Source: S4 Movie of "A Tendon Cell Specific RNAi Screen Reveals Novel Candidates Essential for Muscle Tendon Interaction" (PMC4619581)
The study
The authors use RNAi to knock down genes one by one in the tendon cells of Drosophila and examine the dorsal longitudinal muscles (DLMs, flight muscles that develop in the pupa) and their tendon attachment sites. One gene followed up is Tango1, an endoplasmic reticulum exit protein known from earlier work to act in collagen secretion.

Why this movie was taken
It is one of several time-lapse recordings of tendon-specific Tango1 knockdown at different pupal ages (sr-Gal4,UASmyr-mRFP,mhc-tau-GFP/UAS-tango1-RNAi). The live pupa was filmed with its case intact. Green is MHC-tau-GFP in the DLMs; red is membrane RFP in tendon cell clusters, driven by sr-Gal4. Single panel, with white arrows at the two ends of a muscle fibre. Confocal z-stacks (Olympus FV1000) every 7 min from about 21 h 30 min after puparium formation; the printed clock (h:min) runs from 00:00 to 01:38. Scale bar 25 µm. Which end is anterior is not labelled, and how each stack was displayed is not stated.

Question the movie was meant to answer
When Tango1 is knocked down in tendon cells, what do the DLMs and their ends near the tendon cell clusters look like over this period?

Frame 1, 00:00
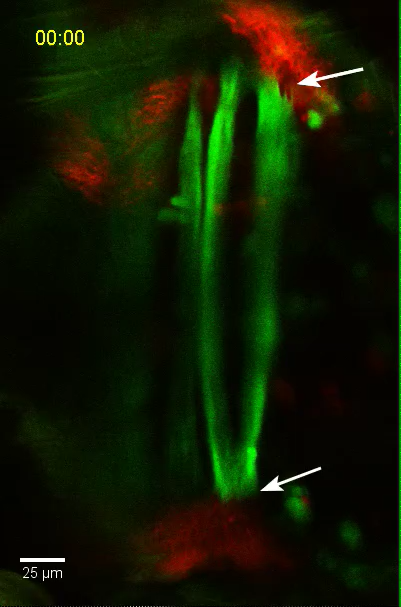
The dorsal longitudinal muscles here are young flight muscle fibres, each a syncytium that must anchor at both ends to epidermal tendon cells. In normal pupae, larval muscle templates fuse with myoblasts and split into these fibres. Their ends then form integrin-based junctions with tendon cells through a shared extracellular matrix, and the fibres shorten markedly before lengthening again as myofibrils mature. Because sr-Gal4 drives the RNAi in tendon cells, the muscle is not directly targeted. The experiment therefore asks whether loss of Tango1, which helps bulky cargo such as collagen leave the endoplasmic reticulum, changes the muscle from outside, perhaps through poorer matrix secretion or tendon cell stress.

At about 21.5 h after puparium formation, the fibres are still long and slender, and the arrowed one spans roughly 235 µm between two tendon clusters marked by myr-mRFP. At one end, its MHC-tau-GFP border breaks into fine points that reach into streaky tendon membrane, suggesting contact is being made. At the other, the fibres converge and end bluntly at the tendon cluster with little overlap, though a junction could lie outside this focal plane. So despite knockdown, the muscle has reached both tendon regions; a still frame cannot show whether these contacts bear load.

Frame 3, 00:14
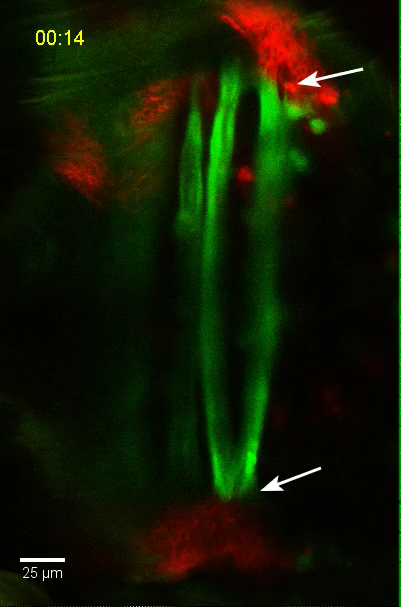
The muscle fibres hold their length over these 14 minutes. Both ends of the arrowed fibre stay beside their tendon clusters, so there is neither measurable shortening nor detachment. Such stability fits anchored ends, but it would also be seen if the fibre were not yet pulling hard. At the end with fine points, fewer remain distinct and the outer edge of the fibre dims. The muscle may be withdrawing or rearranging these processes, though a small focus change could do the same.

The fast activity is around the fibres. Rounded bodies roughly 10 µm across shift or come and go between frames near that tendon cluster, while others fade from view beside the opposite one. Some carry MHC-tau-GFP, some myr-mRFP, and a few apparently both. They are probably circulating haemocytes that have engulfed muscle and epidermal debris, as occurs in normal metamorphosis. Shed tendon cell fragments are another possibility, so these bodies alone do not show knockdown damage.

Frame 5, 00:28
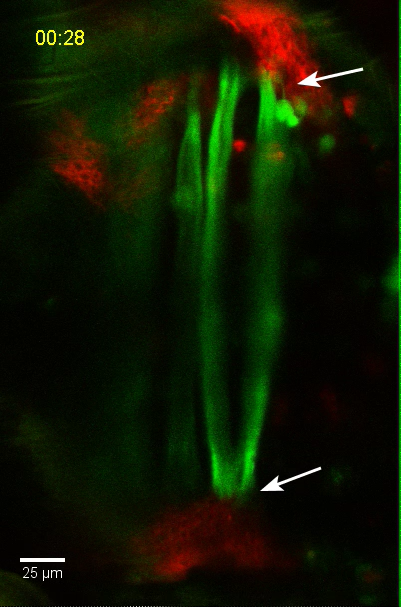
The arrowed fibre keeps its length and stays beside both tendon clusters, so half an hour of recording has shown neither shortening nor detachment. At the end beside the larger tendon cluster, the muscle tip has overlapped the tendon membrane slightly from the start, and this shared zone of MHC-tau-GFP and myr-mRFP is modestly larger at 00:28. Of the three fine processes seen at first, one hair-thin process still points into the tendon. The muscle is therefore keeping its foothold while it simplifies its leading edge, although overlap alone does not prove a junction and a focus change could hide processes.

Rounded MHC-tau-GFP bodies collect against the flank of this end: one brightens there by 00:21, and two sit pressed together by 00:28. They could be haemocytes carrying muscle debris, or fragments shed by the muscle; nothing visible shows them budding off.

On the slender neighbouring fibre, a swelling moves steadily about 15 µm toward the nearer tendon region, roughly 1 µm per minute. That pace would suit a cell crawling along the fibre or cytoplasm shifting inside it, although slow tilting through the focal plane could look similar.

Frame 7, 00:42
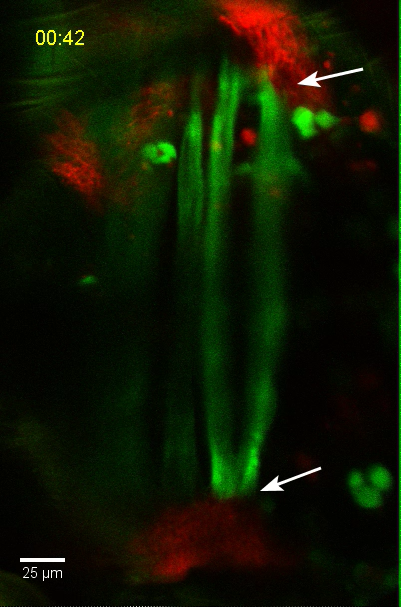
The arrowed muscle fibre still spans the same distance, with its tip against the larger tendon cluster and its other end beside the opposite one, so 42 minutes have brought no measurable shortening or detachment. The last hair-thin process at the first end persists at 00:35 but is barely detectable by 00:42, while the tip still overlaps tendon membrane. The muscle may have retracted it as its attachment matures; in flight muscles, loss of filopodia normally coincides with integrin gathering at the junction (PMC6127725). The process could also have left focus, and no integrin marker is shown here.

The bodies carrying MHC-tau-GFP behave increasingly like motile cells. The pair pressed against the fibre's flank draws about 10 µm away, leaving a clear gap and meeting a third body. The swelling on the slender fibre was probably such a cell: a ring-shaped body appears just off the fibre at 00:35, in line with its path, and moves on at roughly 2 µm per minute. Its GFP surrounds a dark centre with a little myr-mRFP, which would suit a haemocyte packed with phagosomes, though no haemocyte marker confirms this.

Side projections now flank the arrowed fibre below its end. They could be muscle extensions or cells crossing it.

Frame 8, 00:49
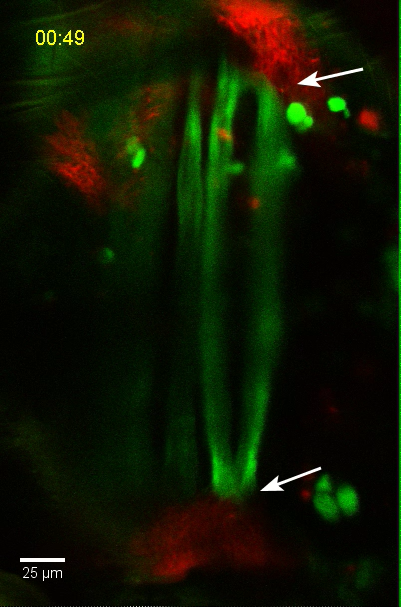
The arrowed muscle fibre remains extended between both tendon clusters, with no clear overall shortening or detachment. Its end beside the larger cluster looks blunter: the MHC-tau-GFP tip that overlapped myr-mRFP has dimmed, and its visible edge lies about 5 µm farther from the tendon than at 00:42. The muscle could have drawn back its leading edge, but a small focus change could do the same, and the opposite end has not moved.

The side projections now look more like separate cells than muscle extensions. One has shifted about 5 µm and now abuts the neighbouring fibre, leaving a gap beside the arrowed one, while the other has rounded into a compact knob.

The bodies carrying MHC-tau-GFP move independently of the still muscle. The ring-shaped one elongates and travels about 12 µm away from the slender fibre. Near the fibre tip, the bright pair stays together while the third body leaves it, moving about 10 µm outward. Near the opposite tendon cluster, a three-lobed group moves nearly 20 µm toward the fibres as a unit. Such independent paths favour crawling haemocytes, probably clearing debris, over passive fragments, although flow could also carry some of them.

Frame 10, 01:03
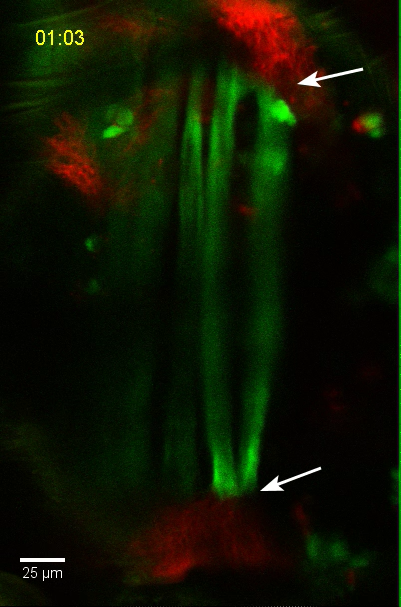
The arrowed muscle fibre still reaches from one tendon cluster to the other, so just over an hour of recording shows no clear shortening or detachment. Its end beside the larger cluster stays blunt and regains no distinct fine processes. A smaller tendon cluster over the outer fibres is fading while the one next to it stays bright, which suggests that the depth being viewed is changing, so the missing processes need not all have been withdrawn.

The knob on the fibre's flank now looks like a cell crossing it: by 00:56 it lies within the fibre's outline as a rounded patch, and it shifts about 8 µm inward overall, probably over or under the muscle. Another body rich in MHC-tau-GFP moves in by a similar distance and overlaps the flank near the tip. Fusion with the fibre is possible, but both remain distinct, so passing or docking haemocytes fit better.

Near the opposite end, the three-lobed group turns and travels about 30 µm past the fibre ends, along the flank of the tendon cluster, while dimming and loosening. Its lobes probably are separate cells, although haemolymph flow could carry them and loss of focus could explain the dimming.

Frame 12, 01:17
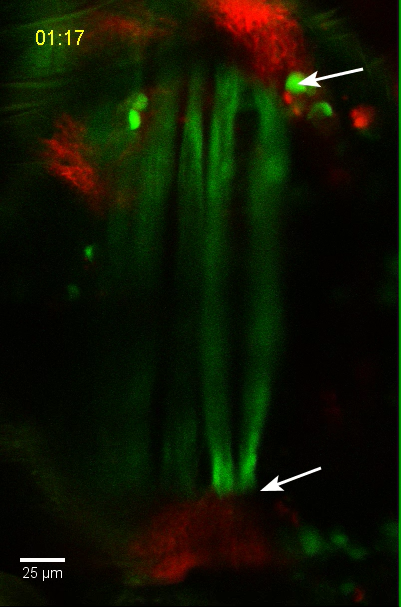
The muscle fibre still spans the two tendon clusters, its blunt end beside the larger cluster and its opposite end unmoved, so 77 minutes have passed without clear shortening or detachment. The bright MHC-tau-GFP now at the tendon margin is probably not muscle regrowing toward its tendon. It appears to be the body that overlapped the fibre's flank: it moves about 8 µm off the fibre by 01:10, then roughly 15 µm along the tendon edge. This argues against fusion for that body and fits a roaming haemocyte.

The patch on the fibre's flank, by contrast, stays in place and blurs into the muscle. Fusion, a local thickening or a cell leaving focus could each explain this.

Farther out, more flight muscle fibres become visible as the tendon cluster over them fades further. These fibres are probably not newly formed; a changing depth of view reveals them and could equally hide the arrowed fibre's finest contacts.

Near the opposite end, the three-lobed group spreads into separate bodies, strengthening the view that its lobes were individual cells. Elsewhere, a pair of bodies reorients and shifts about 10 µm toward the fibres. This traffic alone does not show knockdown damage.

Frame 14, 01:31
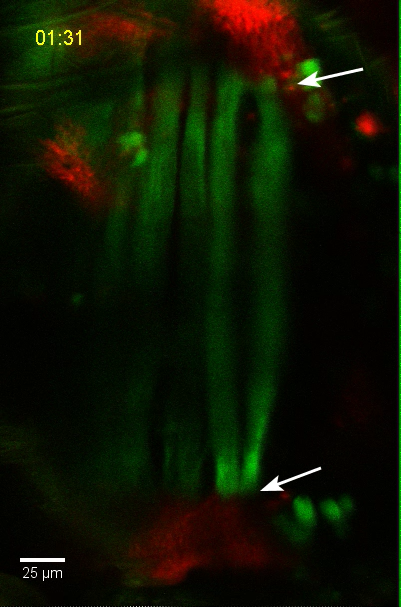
The arrowed muscle fibre is still extended between the tendon clusters, with no clear shortening or detachment after 91 minutes. At its end beside the larger cluster, a small MHC-tau-GFP knob meets the myr-mRFP tendon border by 01:31. It could be the muscle's own tip touching the tendon again or a rounded cell docked there, so it does not settle whether the earlier blunting was withdrawal. The patch on the fibre's flank broadens at 01:24, then flattens into a smooth bulge. A spreading local thickening or a fused cell could explain this, as could a cell leaving focus.

The body at the tendon margin travels about 12 µm away from the muscle tip by 01:24, then nearly stops. The pair beside the outer fibres moves about 20 µm along them, away from the larger cluster, mostly after 01:24. Both fit crawling haemocytes.

Near the opposite end, the dispersed group brightens and travels about 17 µm back along the tendon flank toward the muscle. That shared return path makes haemolymph flow or tissue movement a serious alternative to independent crawling for this group.

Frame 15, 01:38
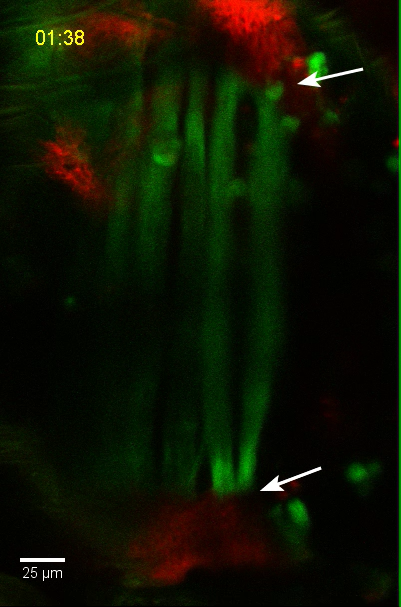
The arrowed muscle fibre ends the recording much as it began, spanning about 235 µm between its tendon clusters; its visible extent has changed by no more than about 3% in 98 minutes, within what focus alone could cause. Tendon-specific Tango1 knockdown therefore has not stopped the fibre from keeping its ends beside both clusters. Normal flight muscles compact between about 20 and 30 h after puparium formation (PMC6453563), but without a matched control this movie cannot show whether shortening is delayed or how strong the contacts are.

The knob at the fibre tip becomes brighter and rounder and shifts about 5 µm to the outer side, so it is probably a docked cell. Similar MHC-tau-GFP bodies now appear on the outer flank and between the two neighbouring fibres; they could be arriving haemocytes, though small muscle protrusions remain possible.

Beside the outer fibres, the pair gives way to one rounded body about 16 µm away, overlapping a fibre. Near the opposite end, one group lies about 25 µm farther along while its neighbour barely moves, so bulk flow alone is a poor explanation here.

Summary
Flight muscle fibres must anchor at both ends to epidermal tendon cells through a shared, integrin-bound matrix. Here the RNAi acts in tendon cells, so it tests whether impaired tendon secretion affects the muscle from outside. From 00:00 to 01:38, starting about 21.5 h after puparium formation, the arrowed fibre stays extended at roughly 235 µm with both ends beside tendon clusters. Its end at the larger cluster changes most. Three fine processes reach toward tendon membrane at 00:00, one is left at 00:14–00:35, and almost none by 00:42. The tip slightly overlaps myr-mRFP from the start, most at 00:28, and loses nearly all of that overlap after 00:42, when it looks blunt. Knobs beside it at 01:31–01:38 may be docked cells. Loss of processes could be normal maturation, since flight muscle filopodia fade as integrin gathers at the junction (PMC6127725), or weak contact. A changing depth of view also contributes, because one tendon cluster fades and outer fibres appear. Rounded bodies, many carrying MHC-tau-GFP, move among the fibres throughout, by 10–30 µm between observations. They are probably haemocytes clearing debris, with haemolymph flow perhaps moving some groups.

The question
With Tango1 knocked down in tendon cells, the DLMs are intact, slender fibres that neither shorten measurably (no more than about 3%) nor visibly detach over 98 minutes. Both arrowed ends remain beside tendon clusters at 00:00, 00:49 and 01:38. The larger-cluster end loses its distinct processes between 00:00 and 00:42, and its visible edge lies about 5 µm back at 00:49; the opposite end stays blunt and still. The movie answers the question partly. Overall form and persistence are clear, but the contact itself is not: depth changes, passing cells obscure the tip, and no junction marker is shown. The study's control movie (S1) shows muscle extensions shortening too, so their loss here is not by itself a defect. That movie shows only one end of the muscles, so without a matched, full-length control this one cannot show whether attachment or compaction is abnormal.

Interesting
1. Some rounded bodies carry both MHC-tau-GFP and myr-mRFP, notably the ring-shaped body at 00:35. Haemocytes may be engulfing both muscle and tendon debris. Similar bodies, with either marker and apparently both, also pass the tendon in the control movie (S1), so the knockdown is not needed for them. I am moderately confident they are haemocytes; a haemocyte marker would test that, and counts in both genotypes would show whether the knockdown changes their number.

2. The larger tendon cluster appears to shift sideways by only about 5 µm by 01:38 while the fibre tip barely moves sideways. Tendon epithelium sliding past a weakly attached muscle is possible but unlikely, because the outermost and opposite clusters shift the same way by about 3–5 µm, and outer fibres come into view as a nearby cluster fades. A curved epithelium viewed at a changing depth explains this better. Tracking in full z-stacks, then cutting the fibre by laser and measuring recoil, would test movement and load.

3. The two fibres that converge at the opposite end seem separated by a cleft that deepens about 5 µm between 00:00 and 00:21, then stays much the same. This could be the last stage of template splitting, or the depth change revealing an existing gap. Confidence is low; a muscle membrane marker and three-dimensional imaging would show whether they share cytoplasm.

